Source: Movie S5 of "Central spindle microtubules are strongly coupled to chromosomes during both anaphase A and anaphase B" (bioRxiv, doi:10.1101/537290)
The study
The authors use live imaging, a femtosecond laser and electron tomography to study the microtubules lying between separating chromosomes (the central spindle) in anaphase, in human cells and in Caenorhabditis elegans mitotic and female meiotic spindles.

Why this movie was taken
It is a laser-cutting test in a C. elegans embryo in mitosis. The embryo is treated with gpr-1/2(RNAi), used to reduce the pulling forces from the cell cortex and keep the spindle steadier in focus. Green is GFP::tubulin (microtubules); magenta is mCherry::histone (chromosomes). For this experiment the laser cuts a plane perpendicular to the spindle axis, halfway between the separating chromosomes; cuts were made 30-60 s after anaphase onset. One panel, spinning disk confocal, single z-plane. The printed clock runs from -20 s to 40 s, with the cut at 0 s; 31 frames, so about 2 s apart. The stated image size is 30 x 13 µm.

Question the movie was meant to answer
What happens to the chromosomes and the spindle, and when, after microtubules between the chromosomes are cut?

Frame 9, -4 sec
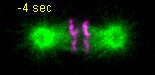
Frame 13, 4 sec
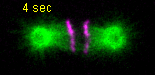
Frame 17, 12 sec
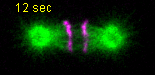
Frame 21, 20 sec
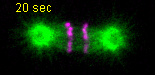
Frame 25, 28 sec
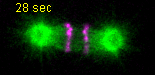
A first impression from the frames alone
The cut produces a quick step apart, then a pause of about 10 s, then recovery, with the poles still. Seen (note measurements): the mean gap goes from about 2.6 to 3.0 µm in the first 4 s, stops near 3.1 µm from about 10 to 20 s, then resumes at about 0.035 µm/s, while the centrosomes stay about 14 µm apart. According to the notes, the uncut gpr-1/2(RNAi) embryo does not pause at this width. Inference: midzone microtubules may both restrain and push. Cutting would first release stored tension, then remove the push until microtubules regrow. A simple push alone does not predict the early step, and a simple brake alone does not predict the pause.

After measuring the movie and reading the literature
Cutting between chromosomes pauses them; early jump doubtful
In the one worm embryo shown, chromosomes stop separating for about 15 s after a laser cut between them and then move again, as the authors report; the small jump just before the stop may be largely time that the movie clock skipped during the cut.

Tests that this claim needs but that do not exist here are sham cuts, bleach-only exposures and true frame times. Causes below are therefore inferred.

In this embryo, cortical pulling is weakened and microtubules between separating chromosomes are cut. The first reader saw a quick step apart, a pause and recovery, and proposed that midzone microtubules both restrain and push.

The pause is real in this one embryo. The gap between plates is 2.61 µm at the cut, 3.00 at 4 s, 3.11 at 20 s and 3.66 at 40 s. Poles are 13.1-13.4 µm apart, not 14, and barely respond. The one uncut movie measured does not pause; two of two cuts in other cell types do. The authors report this in seven embryos, with regrowth as their explanation, and plot it in Figure 5A.

The step is +0.27 µm in one labelled 2-s interval, above uncut variation (SD 0.03 µm). But the clock is doubtful there: plotted points lie about 2 s apart except about 4 s just after the cut, and the rises match this movie. Ordinary motion over 4 s gives 0.17-0.20 µm, leaving about 0.1 µm. A focus change or bleaching may contribute: histone signal drops 10% and a trailing arm disappears. One of two other cut movies shows a step, the human one, equally open to skipped time; the oocyte does not. Against skipped time, the lowest rows do not jump with the rest. Tension release is not excluded and not established. A midzone that both bears tension and drives elongation is already in print.

One detail was not found in the paper. The cut did not span the whole plate in this plane. From 4 to 20 s, five of five bands that lost 41% or more of their tubulin stopped, while two of two that lost less continued at about 1.7 µm/min (fixed-row check). This hints that the drive is partly local. Several measurements speak against a simple local rule: the still-moving rows also slowed by over 40%, middle rows regained tubulin by about 12 s but moved again only near 20 s, and the top rows resumed with little tubulin. It is one embryo, one plane, neighbouring bands, without an uncut control for the lowest rows. Deliberate half-width cuts imaged in several planes with true timestamps would decide it.

As stated, the finding is mostly the paper's own result; the two-sided force reading is not established by this movie.

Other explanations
1. Release of stored tension (first reader): about 25%. For: the residual of about 0.1 µm, larger in cut rows; left plate straightens. Against: 0 step in S7; poles barely move; cut traces in the Figure 5A inset mostly do not rise above uncut ones.
2. Focus change after the z-scan, or histone bleaching, contributing: about 25% (may coexist). For: histone signal falls 10% at once, right plate's lower half dims (133 to 83), a trailing arm vanishes, plate correlation falls to 0.933. Against: pole images stay correlated at about 0.995, and outer edges move.
3. Measurement noise: under 5%.
4. Pause from general laser damage: under 10%. Against: two weakly cut or uncut bands keep moving; off-target ablation did not slow oocyte chromosomes in PMC5684144. Not tested in this embryo.

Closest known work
Nearest: the source preprint 10.1101/537290 (opened): same pause, recovery and regrowth explanation. Left as new: only the row-by-row difference after a partial cut, in one embryo.
PMC5684144 (passages opened): central-spindle ablation blocks oocyte segregation within seconds; off-target control negative. Different division.
PMC12621997 (passages opened): midzone ablation in zygotes speeds pole separation and poleward chromosome movement (braking); cortical pulling intact, UV laser.
PMC10634869 (passages opened): midzone bears cortical tension while promoting elongation, so the push-and-restrain idea is in print.
PMC13081819 (passages opened): mammalian midzone bundles transmit force sideways over up to 4 µm; bears on, and argues somewhat against, strictly local drive.
PMC12632992 (passages opened): central spindle mediates segregation in early embryos, femtosecond ablation.

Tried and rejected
Bleached inner face as sole cause (outer edges move). Noise. Pole recoil (poles +0.03 µm). Duplicate frames: consecutive differences are uniform at 4.5-5.3, which cannot reveal a longer interval. Tubulin as a clock: no refill between frames 11 and 12, so any skipped time lies before the GFP exposure of frame 11 (inference). Not completed: kinetochore registration in S2 failed with a software error; the first S7 measurement failed with it and was rerun; lowest S4 band could not be fitted.

